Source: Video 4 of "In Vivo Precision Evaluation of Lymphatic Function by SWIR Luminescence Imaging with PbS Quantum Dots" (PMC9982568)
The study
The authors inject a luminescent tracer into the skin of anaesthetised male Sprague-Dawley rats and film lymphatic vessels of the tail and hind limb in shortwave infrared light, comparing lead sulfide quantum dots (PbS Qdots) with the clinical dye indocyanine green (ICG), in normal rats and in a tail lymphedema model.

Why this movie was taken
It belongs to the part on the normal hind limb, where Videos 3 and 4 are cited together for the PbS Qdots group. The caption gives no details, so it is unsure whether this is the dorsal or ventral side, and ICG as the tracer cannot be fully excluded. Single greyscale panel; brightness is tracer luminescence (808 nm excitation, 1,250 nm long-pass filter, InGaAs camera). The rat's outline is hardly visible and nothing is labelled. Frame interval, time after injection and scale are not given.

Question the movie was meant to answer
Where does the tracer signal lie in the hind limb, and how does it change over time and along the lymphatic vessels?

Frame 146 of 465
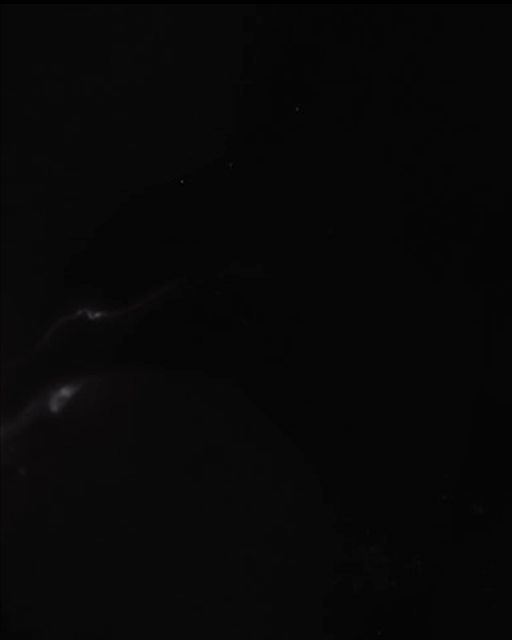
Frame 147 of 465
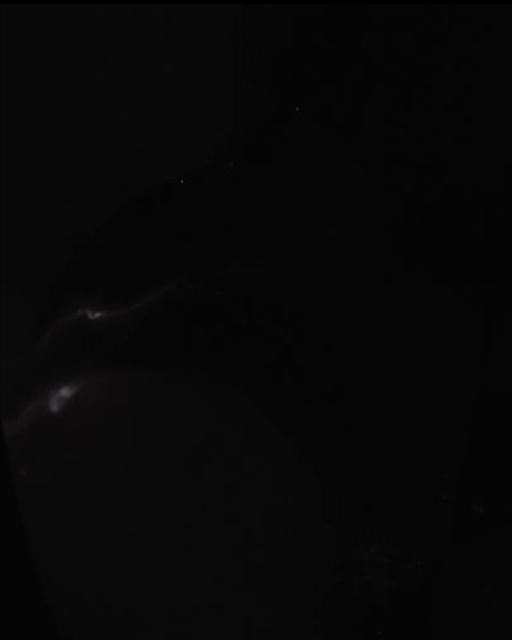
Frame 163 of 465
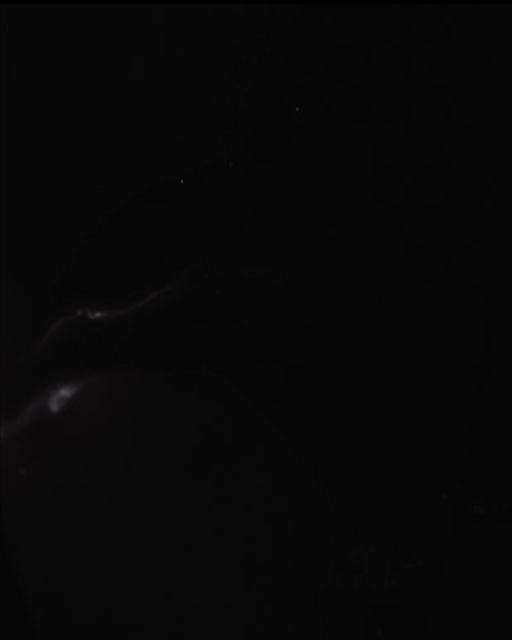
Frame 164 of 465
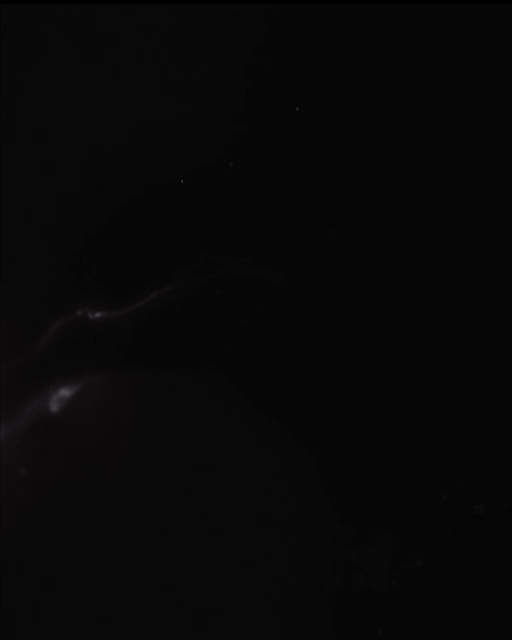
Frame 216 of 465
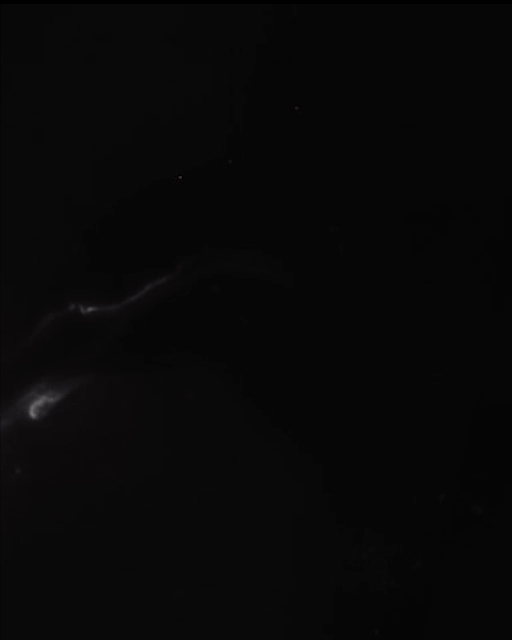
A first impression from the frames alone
Packet timing has two interval classes, and both short intervals contain a mechanical disturbance or large inflow. The flares recorded near frames 144, 197, 231, 283, 340, 393 and 430 give intervals of 53, 34, 52, 57, 53 and 37 frames. Four are nearly equal (52 to 57) and two are distinctly shorter. The first short interval contains the strongest limb-tissue displacement (about 212 to 220). The second contains the object's widest sweep (frame 407) and the unusually large inflow. After the first short interval the next is again 52, as if the clock was advanced and reset. The object was also in view during long intervals (147-163, 257-340, 376-393) without shortening them, so its presence alone does not set the timing. Isolated collecting lymphatics are known to contract more often when stretched or filled. A lymphangion pacemaker triggered early by stretch or preload is therefore a plausible inference, and it explains the data better than hand pressing alone. With only two short intervals the association could be chance.

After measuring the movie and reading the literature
Two early lymph pulses, handling link unproven
In a rat hind leg, tracer pulses passed along one lymph vessel at four intervals of 52-57 movie frames and two shorter ones (34 and 37 frames) that overlapped handling, but a motionless leg in a companion movie also gave short intervals, so an early-triggered natural pacemaker is not shown.

What cannot be settled comes first: the pacemaker claim needs pressure or diameter, repeated timed handling and a pump inhibitor, none of which the movie supplies.

Collecting lymphatics move lymph in packets. The reader saw seven packets cross a bright spot on one hind limb vessel. All seven times hold in a motion-tracked trace, with intervals 53, 34, 52, 57, 53 and 37 frames. Filling comes first upstream and then at the kinks, so these are travelling packets. The seventh differs: its fill is slow and large, and the spot stays bright to the end.

The link to disturbance is weaker than stated. Strong tissue displacement occurs in 1 of 2 short intervals (37.6 against 2.2 px path), and it began at 187, in the preceding normal interval. Object entries or withdrawals fall in 3 of 4 long intervals without shortening them. Interval against displacement gives -0.59, p 0.12 with six intervals. 'Displacement, sweep or large inflow' was defined after seeing the result.

One detail favours causation. Both early fills start within a frame or so of a release: tissue return at 220, object withdrawal at 409. But only 2 of 4 releases do this (p 0.07, chosen afterwards); that at 163-164, at a similar phase, did nothing. The coincidence suits fluid passively pushed or let go at least as well as a triggered beat. Part of the jump in frame 409 may be uncovering or glare; the climb over about 15 frames is not.

Video 3 is the control. In 8 of 8 intervals its tissue moves 0.2 px or less and no object enters, yet the intervals are 34, 30, 34, 24, 12, 48, 40 and 72 frames. A neighbouring level repeats the sequence, although a strict threshold loses one or two events and a more proximal site is regular, at 40-48. It is another recording, perhaps another side or animal, with unknown frame time, and hidden handling outside the field cannot be excluded. Only relative spread can be compared. Short intervals therefore do not need visible handling.

The source paper plots signal along the vessel, not beats in time. A published model already has disturbance-triggered, irregular contractions, with mouse traces; rat thoracic ducts entrain to oscillating shear, while sustained axial stretch slows rat tail collectors.

Seen: two short intervals in one vessel, both overlapping some handling. Untested: cause. Irregular transport (about 50%) or passive displacement (about 35%) is likelier than pacemaker reset (about 13%).

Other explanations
1) Passive push or release of tracer by handling, about 35%. For: 2 of 2 early fills start at a release (220, 409); the second is much larger and leaves a lasting plateau, like extra supply. Against: 2 of 4 releases (163-164, 341) gave nothing; packet 231 is of normal size; pressing is never seen and the object may only shade the bright injection site. 
2) Lymphangion triggered early with clock reset, about 13%. For: the interval after the first early beat is 52; pressure speeds isolated collectors (abstracts). Against: one reset only (the second is cut off by the movie's end), strong displacement in 1 of 2 cases, no pressure or diameter, origin upstream out of view; sustained axial stretch slowed rat tail collectors, and work cited there found no change in bovine frequency with axial load. 
3) Splice, tracking, encoder or glare creates the timing, about 2%. Against: flares survive tracking, show at the kinks, and the inflow climbs gradually.

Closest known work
Nearest opened: PMC5147819, a stretch and nitric oxide model in which random disturbances trigger contractions after a refractory period, with irregular intervals in mouse traces. Same: early triggered beats and also irregularity without handling. Left as new: only the coincidence in an intact handled rat limb, 2 events, unproven. 
Others opened: PMC6456495, rat thoracic duct entrained to oscillating shear, ex vivo and periodic. PMC7125298, axial stretch lowers frequency ex vivo, opposite sign for sustained stretch. PMC6912440, manual drainage; measures pathways, not beats. PMC3744037, rat tail packet frequency higher at tracer arrival. PMC13568506, rat popliteal packet rates. PMC7763507, review of extrinsic and intrinsic pumping. PMC4785392, infusion activates vessels. 
Not opened, abstracts only: PMC7600536, PMC12632312, frequency rises with pressure. Davis 2009 on rate-sensitive stretch was seen only as a citation and not found for reading.

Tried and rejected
Smoothing sweep confirmed times. Shift test of flares against handling: no association, low power. Interval against displacement: -0.59, p 0.12. Release-to-fill: 2 of 4, p 0.07, post hoc. Glare as the sole cause of the last inflow rejected; a contribution at frame 409 not excluded. Splice not supported. Tail movies: no clean packet train. Video 3 bands at rows 438-462 mix dips and rebounds and rows 512-558 gave few or no detections; not used. Row 482-490 gives extra events near 347 and misses some. No rate per minute: frame time unknown.

